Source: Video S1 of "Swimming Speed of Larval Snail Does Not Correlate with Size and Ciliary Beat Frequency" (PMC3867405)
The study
The authors film freely swimming veliger larvae of the Atlantic slipper snail, Crepidula fornicata, 2-19 days after hatching, with high-speed microvideography. They measure swimming speed, shell length, ciliary beat frequency and the position of the velum, the ciliated lobes used for both swimming and feeding, and ask how these are related.

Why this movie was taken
It is an example recording of one 19 day old larva, untreated and untethered, used to look at how it holds its velar lobes while swimming. Larvae were in a small culture flask of seawater holding about 70-80 animals. The small bright dots are 3 µm polystyrene tracer particles added to show water flow; there is no fluorescent marker. Single monochrome view, LED-lit, with the camera horizontal so that the field is vertical. Captured at 2000 frames per second and replayed at 200, so ten times slower than real; the file repeats many frames and no clock is printed. Scale bar 0.5 mm; the field is probably the larger one used, about 2.7 × 2.7 mm.

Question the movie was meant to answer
How does the larva hold and move its two velar lobes as it swims, and does their extension or orientation change?

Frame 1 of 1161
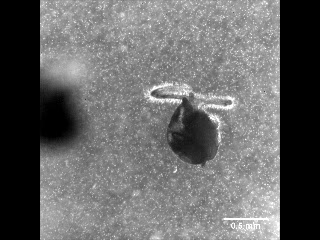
This 19 day old veliger swims and feeds with one organ, the velum, whose two ciliated lobes extend from the head at the shell opening. In gastropod veligers generally, long preoral cilia on the lobe rim beat to drive water past the velum. That flow lifts the dense shell and carries food particles toward the rim, where shorter postoral cilia help capture them and a food groove takes them to the mouth. Muscles in the lobes and the velar retractor can fold, tilt or withdraw the velum, so the larva could alter thrust through lobe posture as well as beat frequency. The recording tests whether an undisturbed animal does this.

At present the velum is fully deployed: both lobes reach out sideways, spanning about 0.9 mm, wider than the roughly 0.75 mm shell is long. The shell hangs beneath them, the usual stable swimming posture. One lobe is tilted enough to show part of its face, while the other lies nearly edge-on, so their orientations already differ slightly in this view. A bright fringe around both rims marks the cilia, though single strokes cannot be judged from one frame. A second, smaller fringe edges the shell's shoulder beneath the edge-on lobe and may be the ciliated foot, mostly hidden by the shell. Swimming direction is also not yet known. The blurred dark body nearby is probably another larva outside the focal plane.

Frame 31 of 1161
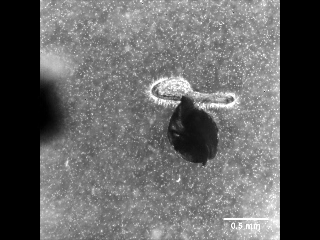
The larva is nearly hovering and turning slightly while its velum stays fully open and pumps water. The shell barely changes height, whereas tracers to one side and above stream about 0.08 mm toward the velum and those beneath the shell run down about 0.1 mm; a crescent-shaped particle there sinks as far. Water that converges on the lobes and leaves below is what ciliary beating would produce and a uniform current would not, so the rim cilia are probably making enough lift to offset the shell's weight.

The lobe that already showed part of its face progressively exposes more of it, with its far rim rising, and the other lobe also opens slightly to view. Their span hardly changes, so neither lobe is being withdrawn. Over the same interval the shell's translucent window narrows, its outline shifts and the fringe on its shoulder, perhaps the foot, sinks behind the shell's edge, so the whole body is rotating. That probably explains at least part of the lobes' apparent tilt; muscles may also be angling them, but one view cannot separate the two.

The out-of-focus neighbour, probably a larva, is leaving the field independently.

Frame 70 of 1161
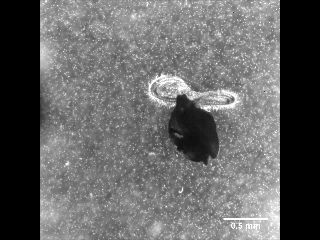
The larva keeps hovering with both lobes fully spread while the velum's orientation to the camera continues to change. The lobe that was already tilted now shows a nearly complete oval rim, and the second has opened from a thin bar into a narrow ellipse. Their combined span stays near 1 mm including cilia, so this is reorientation rather than extension or retraction.

The shell's outline and lower notches also shift, so the body is still turning. Tilting the whole animal slightly toward or away from the camera would open near edge-on lobes considerably while barely changing shell length, as seen here. Body rotation could therefore explain much of the change, but the lobes' unequal opening leaves room for separate muscular adjustment. Dark strands now crossing the base of the second lobe might be muscle or folded tissue.

The crescent-shaped particle sinks another 0.1 mm or so while the shell holds its height, still consistent with ciliary downwash supporting its weight.

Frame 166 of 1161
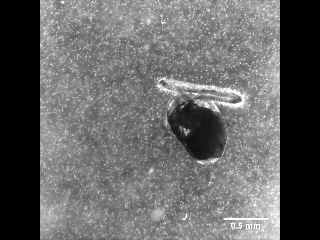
The larva swings its velum from an open, oblique view to nearly edge-on while both lobes stay fully spread. The lobes open slightly further at first, then the broad oval lobe narrows steadily. Its partner arches into a thin band before showing a slim ellipse again, and the two now lie almost in line across a span still near 1 mm. The body turns too: the notched lower outline becomes a smooth oval, the translucent window broadens and clear margins, probably shell lip, appear beside the opening.

Rotation alone no longer seems enough. Rigid, coplanar lobes should open equally to view, yet they began unequal and now align, so the angle between them has probably changed, presumably through velar muscles. Curved lobes leave some doubt.

The shell keeps its height, drifting sideways under 0.1 mm, while the crescent particle sinks about 0.3 mm. Lift therefore still roughly balances weight despite the reorientation.

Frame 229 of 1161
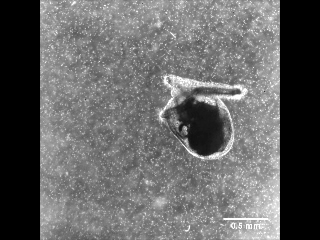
The larva keeps turning about its long axis while hovering, bringing the broad side of its shell toward the camera. The shell's profile widens from about 0.65 to 0.8 mm, and its transparent wall separates from the dark visceral mass, probably digestive gland and gut. A pointed, bright-fringed tip steadily emerges from the opening on the side away from the wider lobe; it is probably the ciliated foot.

The velum stays open and fringed with cilia, spanning just under 1 mm. Its slim ellipse closes to a dark bar, so the rim is now seen almost edge-on, with no sign of withdrawal. Because this follows the body's turn smoothly, my earlier inference that the angle between the lobes had changed is less secure: rotation of curved, unequally viewed lobes may explain much of it.

The shell rises only about 0.05 mm. The crescent particle sinks another 0.13 mm, more slowly per frame than before, as expected if velar downwash weakens with distance.

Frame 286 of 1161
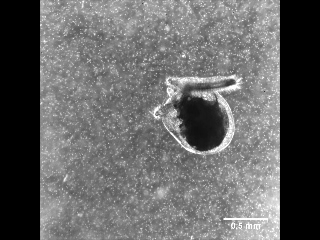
The larva is now raising the outer end of its wider lobe while both lobes stay deployed. The dark bar along this lobe goes from nearly level to sloping about 8–10° upward toward its tip, steadily over the interval, while the shell's lower edge tilts by only a few degrees. Velar muscles could be tilting the velum on the body. But the larva is also still turning, as its visceral mass hides the pale window and the clear shell margin widens on the far side, and an oblique velum would change slope in projection as it turned. That may also explain why the span shortens to about 0.85 mm. The probable foot protrudes further and bristles with cilia.

Separate tufts of rim cilia now stand out on the wider lobe. A rod-like particle above is apparently drawn down about 0.23 mm toward the velum, speeding up as it nears. The crescent sinks another 0.1 mm, no longer clearly slowing. This fits the velum pulling water in from above and sending it down, as the shell rises about 0.06 mm.

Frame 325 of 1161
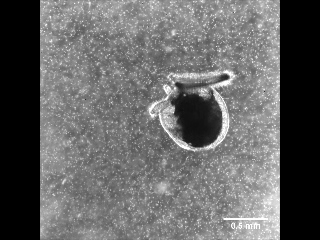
The larva keeps turning toward a side view, carrying one spread lobe toward the camera and probably the other behind it, so the velum looks shorter without being withdrawn. Its visible span falls steadily from about 0.83 to 0.75 mm, while its rim stays fully fringed with cilia and the probable foot goes from a pointed tip to a long, blunt tongue with a ciliated end. The small, pale knob between velum and foot also stands clearer, perhaps a tentacle or part of the head.

The near lobe's dark bar gains a distinct inner end and bows, its outer tip curving upward. That suggests a shallow dish seen almost edge-on, so the slope I described as the larva raising its lobe is weaker evidence for muscular tilting. Fine cross-bands along the rim are probably cilia, possibly grouped in metachronal waves.

The shell climbs about 0.04 mm, so lift still slightly exceeds weight. The rod-like particle above sinks closer, then disappears; capture cannot be inferred.

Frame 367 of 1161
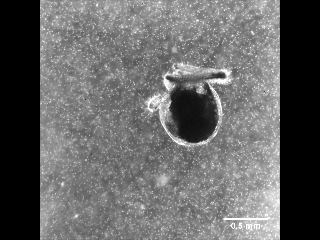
The larva keeps climbing with both lobes deployed as it turns past side view. The shell's profile narrows from about 0.78 to 0.70 mm, and the probable foot foreshortens from a tongue into a rounded, bristling end, as if swinging toward the camera. The near lobe's dark bar lengthens from about 0.53 to 0.64 mm, steadily covering the pale knob, while total velar span stays near 0.77 mm. It is therefore turning in view, not extending.

This bar levels from about 10° to 3° as the far lobe's foot-side edge rises. Both rims rotate in the same sense, and the shell's base swings slightly the same way, so whole-body rocking explains much of the change; muscles may add some lobe tilt.

The shell rises about 0.06 mm. Tracers below it run down about 0.12 mm and those above and to the side are drawn about 0.1 mm toward the velum, and the water well away from the larva does not rise. The climb is therefore active swimming on ciliary lift, not a ride on an upward current. An out-of-focus body beneath rises about 0.09 mm, but at another depth and against the flow in the larva's plane, so it says little about the water lifting this animal.

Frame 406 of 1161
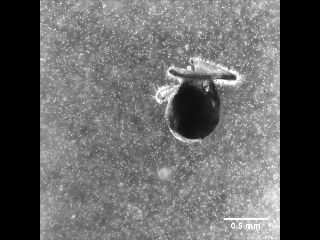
The larva rocks its velum the opposite way while it keeps turning, with both lobes fully spread. The near rim passes through level, and its foot-side end rises until it slopes about 5–8° the other way. This swing is steady at first, then eases slightly at the end. The far rim steepens from about 7° to 20°, uncovering a broad ciliated face. The shell's long axis tilts much less, so the velum has probably moved on the body through velar or neck muscles.

Turning still contributes: the shell narrows from about 0.70 to 0.61 mm and its clear margins shrink. The near rim's lengthening to about 0.75 mm is therefore probably projection, not extension. The foot rises toward the velum and looks like a tongue again, perhaps lifting actively.

The shell climbs only about 0.04 mm. The blurred body below rises about 0.08 mm, but a bright particle farther from the larva keeps its height, arguing against a uniform upward current as the cause of the climb.

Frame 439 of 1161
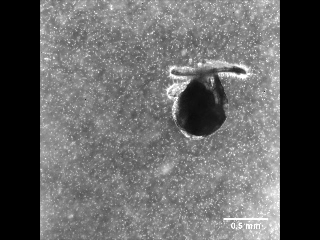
The larva brings its velum back to nearly level as it keeps turning, with both lobes fully spread. The near rim's outer end, away from the foot, rises gradually until the overall slope is close to zero. The far lobe's broad face closes to a narrow strip as its own rim flattens. Both rims level while the shell tilts little, which still suggests some velar or neck movement, but turning a curved velum edge-on could also do this. The rim's final gentle wave may be two curved lobes overlapping in projection.

The foot foreshortens against the shell and the pale window reopens opposite it, so the body is still rotating. The velar span's growth from about 0.76 to 0.86 mm is thus probably reorientation, not extension.

The shell rises about 0.04 mm and drifts 0.09 mm away from its foot side. Above, a bright particle sinks about 0.15 mm toward the velum, accelerating near it, which again supports ciliary inflow. A fainter neighbour barely descends, perhaps because it lies outside the strongest flow.

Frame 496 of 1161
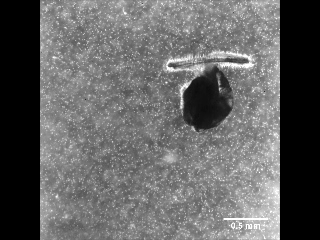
The larva keeps turning, bringing both spread lobes broadside to the camera, so the velum appears longer without having to extend. Its span including cilia grows steadily from about 0.9 to 1 mm, while the two overlapping rims merge into one nearly straight bar. The probable foot shrinks to a ciliated fringe beside the shell, and the pale window opens opposite. The shell, with its window, basal notch and shoulder fringe, now looks like a mirror image of its view at the start, as a nearly opaque body does from behind, so the larva has made about half a turn.

The rim also tilts about 4°, its foot-side end lower. The shell moves about 0.08 mm sideways beneath a laterally steady velum, and more of the pale neck shows. An off-centre shell turning would do this, though neck bending or extension may contribute.

The shell climbs about 0.06 mm. Tracers below it run down about 0.14 mm and those above and beside the velum converge on it by about 0.13 mm, while the water farther off does not rise. The velum is therefore still pumping, and the ascent is swimming rather than a rising current; the blurred body rises faster, but at another depth.

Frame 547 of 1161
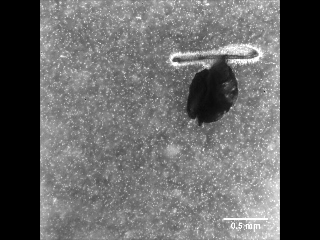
The larva briefly shows the face of one lobe as it turns: the lobe away from the foot opens to view while its partner stays nearly edge-on. The exposed face is a thin crescent at first, then opens quickly to about 0.2 mm high and partly closes again by the end. The shell meanwhile turns smoothly one way, the foot's fringe disappearing against it as the pale window shrinks and the basal notch returns. The same lobe opened in the same way early in the movie, when the shell showed the mirror image of this view, so the opening is mostly the turning of a curved or obliquely set lobe. The closing is different, because at the matching view half a turn ago that lobe went on opening. The velum is therefore probably held differently on the body now, through velar or neck muscles, unless the whole larva leans differently toward the camera.

Total span stays near 1 mm, so neither lobe is withdrawn. The rim also levels by a few degrees.

The shell rises about 0.06 mm and drifts about as far sideways. Tracers beneath it run down about 0.13 mm and those above converge on the velum, again fitting ciliary inflow and downwash.

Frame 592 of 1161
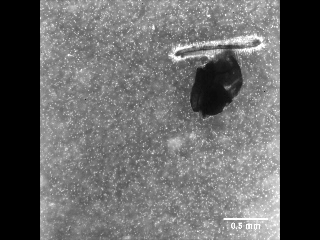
The larva tips its velum in two steps while both lobes stay spread. The lobe that had shown its face quickly closes to nearly edge-on. Meanwhile its partner's outer end dips relative to the base, so the lobes briefly meet at a shallow angle of roughly 8–9°. The first lobe then lifts toward the same slope, leaving the velum nearly straight and tilted about 8°, up from 5°. The shell tilts much less and more tissue appears beside its opening, so velar or neck muscles have probably moved the velum on the body. The earlier pass supports this: when the shell last showed this view, mirrored by half a turn, both lobes lay open to the camera, whereas now both are nearly edge-on although the shell's tilt in this plane differs by only 2–4°. A different lean of the whole larva toward the camera could still account for part of it.

The shell climbs steadily by about 0.09 mm while a blurred particle beneath sinks roughly 0.12 mm. Above, a bright particle moves down and sideways toward the velum, accelerating. Tracers share this pattern, sinking about 0.1 mm below the shell, so ciliary lift and not a rising current carries the larva up.

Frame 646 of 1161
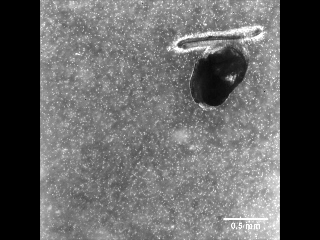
The larva holds its spread velum at a nearly constant tilt of about 8–9° while it climbs and its shell keeps turning. The higher lobe briefly shows a little more of its ciliated face, then closes. Meanwhile the lower lobe gradually exposes a pale strip below its dark rim, probably its underside or second edge. Both could be slight lobe adjustments, but the turning body explains them as easily: the shell widens from about 0.58 to 0.66 mm, its basal notch smooths, and tissue at its opening comes into view. Total span stays near 1 mm, so the velum is not retracting.

The shell and velum rise together by about 0.1 mm. A bright particle from above travels about 0.24 mm down and 0.18 mm sideways to the cilia at the lower lobe's tip, again fitting velar inflow; contact or capture cannot be confirmed. Tracers below the shell sink about 0.1 mm and those to the side move about 0.12 mm toward the velum, while the water away from the larva does not rise. The ascent is therefore propelled by the velum; the large blurred body that rises about as much lies at another depth.

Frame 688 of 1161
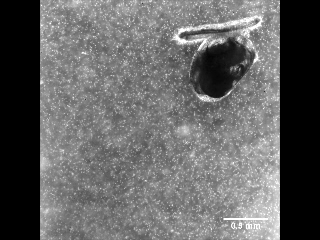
The larva keeps turning and climbing, swinging its foot back into view while both lobes stay spread. A bright-fringed tip, probably the ciliated foot, emerges late in the interval beneath the higher lobe, opposite where it disappeared earlier. The shell broadens steadily from about 0.65 to 0.75 mm including this tip, and clear margins open around the visceral mass. These changes fit continued one-way rotation, so the foot need not have been actively extended.

The velum tilts only a degree or two more, and its span shortens slightly to about 1 mm, as turning would produce. The lobes therefore hold a fairly steady posture. The velum rises about 0.11 mm and the shell's base about 0.08 mm, but rotation may account for the difference.

What is probably the particle that reached the lower lobe's tip drops beneath the rim, quickly and then more slowly. This suggests it was swept past in the ciliary downwash rather than captured. The blurred body still rises about 0.06 mm.

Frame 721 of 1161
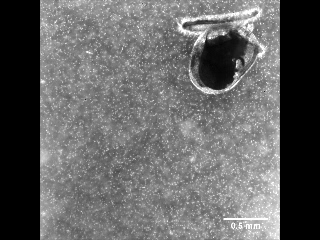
The larva keeps turning toward its other side view while climbing, with both lobes deployed and their tilt nearly fixed at about 10°. The probable foot emerges steadily into a pointed, ciliated tip, widening the profile including it from about 0.76 to 0.85 mm. The shell's clear margins broaden around the visceral mass, and a pale knob reappears between foot and velum, resembling the probable tentacle or head part seen earlier from the opposite side. The velar span shortens from about 0.98 to 0.92 mm, as turning would produce, so retraction need not be involved. The lower lobe shows slightly more of its pale strip, but this too could be projection.

The shell rises about 0.08 mm, whereas the blurred body below rises only about 0.03 mm. A rod-like particle far to the side hardly changes height, and a bright one beside the shell sinks about 0.08 mm. Tracers in the larva's own plane agree: they sink about 0.07 mm just below the shell and are drawn in sideways above, and none far from the animal rises appreciably. Ciliary propulsion therefore drives the climb.

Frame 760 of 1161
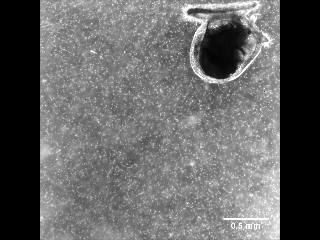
The larva is levelling its velum as it climbs and turns into side view, with both lobes still spread. The slope falls from about 11° to 6°, little at first and then steadily, because the lower lobe's tip rises about 0.16 mm while the higher, foot-side tip rises about 0.09 mm. The shell's long axis tilts much less, so velar or neck muscles may be moving the velum on the body. Turning also contributes: the span shortens to about 0.85 mm, the probable foot projects further, and the visceral mass covers more of the pale window. In the matching opposite side view the shell was a close mirror image of this one, tilted the same to within about 2°, yet the near rim sloped about 6° up away from the foot, whereas now the foot-side end is about 5° higher. Turning alone, or rocking of the whole body in this plane, cannot produce that difference of roughly 10°, so the larva has probably reset the velum's angle on its body since then.

The shell rises about 0.12 mm, faster after a slow start. The blurred body rises about 0.07 mm, but a bright spot below it sinks about 0.06 mm, so ciliary lift remains the likelier main cause.

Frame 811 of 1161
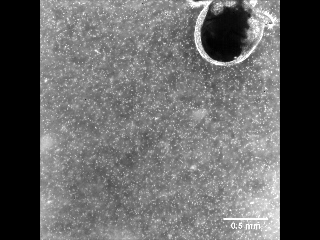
The larva now climbs faster than in any earlier interval, carrying its spread velum out of the top of the field. Its shell rises about 0.2 mm, while the blurred body rises only about 0.07 mm and a bright spot below sinks about 0.04 mm. A small blurred particle just beneath the shell also sinks about 0.09 mm, slowing as it goes. This matches downwash weakening with distance and strengthens the case for ciliary lift. Faster beating or a more level velum could explain the extra speed, but neither can be measured here.

The near rim looks almost level just before it leaves, continuing the earlier levelling, and shows no sign of retraction while visible. Lobe posture cannot be followed after that.

The body is still turning: the visceral mass shifts to cover the pale window, and the probable foot lengthens from a pointed tip into a blunt, bristling tongue, as it did in the opposite side view. Rotation explains this without active extension, although the foot may also be moving.

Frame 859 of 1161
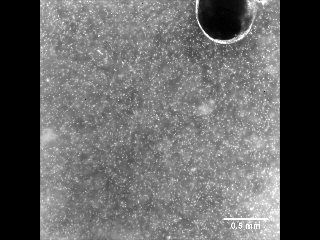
The larva keeps climbing slightly faster than before, carrying all of its velum out of view. Its shell base rises about 0.24 mm at a fairly steady pace, so lift continues to exceed weight. The last sliver of spread rim leaves early in the interval, so whether lobe posture, beat frequency or both sustain this ascent cannot be judged.

The body turns on past side view. At matching heights the shell narrows from about 0.77 to 0.67 mm, and its clear margin opposite the foot thins to a line. The probable foot shortens from a tongue to a bristling tuft closer to the shell, as it did after the earlier side view. Foreshortening explains this without active withdrawal.

Two blurred bodies rise about 0.07 mm, while a bright spot below sinks slightly and a rod far to the side keeps its height, drifting about 0.03 mm toward the larva. This uneven motion suggests local flow, perhaps recirculation or entrainment, rather than a uniform upward current, so ciliary propulsion remains the likelier main driver.

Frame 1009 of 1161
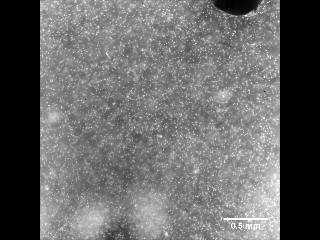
The larva stops climbing, and the stream of water it was driving dies away with the climb. Its shell base rises about 0.3 mm, half of it at the start; the ascent then fades to almost nothing. Tracers beside the shell, which were running down briskly, slow to about a tenth of that speed between about frames 880 and 945, and the downflow seen beneath the larva while it hovered earlier does not return. This is therefore not a return to hovering on the same ciliary lift. Probably the velar cilia have stopped or slowed greatly, or the velum has been drawn in; gastropod veligers can arrest their velar cilia (PMC7017327). A dense shell without lift should sink, so something probably holds the larva up, perhaps the water surface or a wall. The velum is out of view and none of this can be seen. The shell's edge stays about as sharp as before, so a large move out of focus is unlikely.

Two blurred bodies keep rising steadily by about 0.15–0.22 mm, so the recording itself has not slowed.

The shell keeps turning and possibly tilts: its bright margin becomes lopsided and thins to a small, uneven patch on the side where the foot was. The larva also drifts about 0.15 mm sideways, and nearby tracers drift slowly the same way.

Two pale, blurred patches flanking a dark one rise into view below. They could be the spread lobes of another larva swimming out of focus, though identity is uncertain.

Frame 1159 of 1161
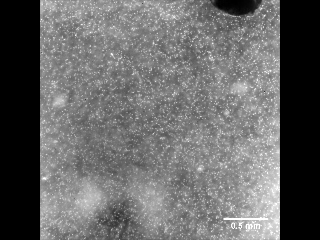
The larva stays almost still near the top of the view and drives hardly any water. Its shell sinks gradually by about 0.03–0.04 mm, levels off, and returns almost to its starting height by the end. Tracers beneath and beside it move only about 0.02–0.04 mm in the whole interval, where water beneath the larva moved about 0.4 mm in an equally long stretch of the early hover. The velum is therefore probably not supporting the shell by its usual downwash, and the larva may be resting against something, though the velum is out of view. The small dip and recovery need not be changes in lift; slight tilting or turning of the shell could produce them.

The body is still turning, but far more slowly: since side view it has taken about 300 frames over a change of aspect that took little more than 100 earlier. The bright margin patch disappears and a small notch emerges, so the shell again resembles its first view, after about one full turn. Two blurred bodies rise about 0.09 and 0.17 mm throughout, so the dip does not follow their motion.

The pale patches and dark body below rise together by about 0.15 mm, keeping their spacing. This fits another larva with spread lobes and a hanging shell.

Overall, the filmed larva kept its velum extended whenever visible while its orientation changed. Body rotation explains much of that change, and velar or neck movement probably some.

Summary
The veliger hangs its dense shell beneath two spread, ciliated lobes. Tracers converge on the velum from above and the sides and stream down beneath the shell, so the lobe cilia are pumping water downward for lift; in veligers generally the same flow brings food. Times are file frames, because repeated frames prevent conversion to seconds.

From frames 1 to about 229 the larva nearly hovered while turning about its long axis. It then climbed, slowly at first. Water away from it did not rise, so it swam up rather than being carried. It showed one side at about 286–325, a mirror image of its first view near 500 after half a turn, and the other side at 721–811. The shell at 1159 again resembles frame 1, so it completed about one turn, the last part much more slowly.

The climb was fastest around 760–880. Between about 880 and 945 both the climb and the stream of water beside the shell died away, and the larva then stayed almost still to the end with hardly any downflow beneath it. The shell rose about 1.7 mm in all. The velum stayed open while visible. Its upper part began leaving the field between 760 and 811 and was gone by 859.

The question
The movie answers partly. The larva held both lobes extended in every frame where the velum was visible (1 to about 811), with no retraction. Span varied from about 1 mm to 0.75 mm (325) and back (496), following body rotation, so real extension changes are not shown.

Apparent orientation did change, with the slope swinging from about 10° one way to 11° the other. Much of this is turning: the opening of one lobe at 497–531 repeats the view at 1–31, half a turn earlier. But at other matching shell views the velum differs. Both lobes were open to the camera around 71–101 and nearly edge-on around 553–600, and the near rim's slope differs by about 10° between 277–287 and 763–771, although the shell's own tilt in this plane agrees to within 2–4° and about 2° respectively. The larva therefore probably re-angles its velum on its body by velar or neck muscles. The slope difference is the stronger case; a different lean toward the camera could explain part of the first. Posture during the fastest climb was largely unseen.

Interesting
1. The larva turned one way throughout, fairly steadily until its climb ended, and then slowed. Unequal thrust or tilt between lobes, or its asymmetric shell, could cause the turning, perhaps as part of a helical path. I am confident of the turning, not the cause. Two orthogonal cameras with beat frequency measured on each lobe would test it.

2. Its downwash almost vanished near the end, yet it did not sink. Cilia may have arrested, as gastropod veligers can do (PMC7017327), or the velum may have been withdrawn, while the water surface or a wall held the larva up. The loss of flow is measured; cause and support are guesses, because the velum was out of view. A camera tracking the larva would settle this.

3. A bristling structure, probably a ciliated foot, projected in both side views (286–325 and 721–811). It may be developing for crawling, or add steering or sensing. In another laboratory, 75% of cultured larvae of this species could metamorphose at 19 days after hatching (PMC4974925), so a crawling foot would be timely. Its projection there is clear; identity is probable, function speculative, and its apparent lengthening may be projection. Electron microscopy, and filming it across ages and near settlement cues, would help.

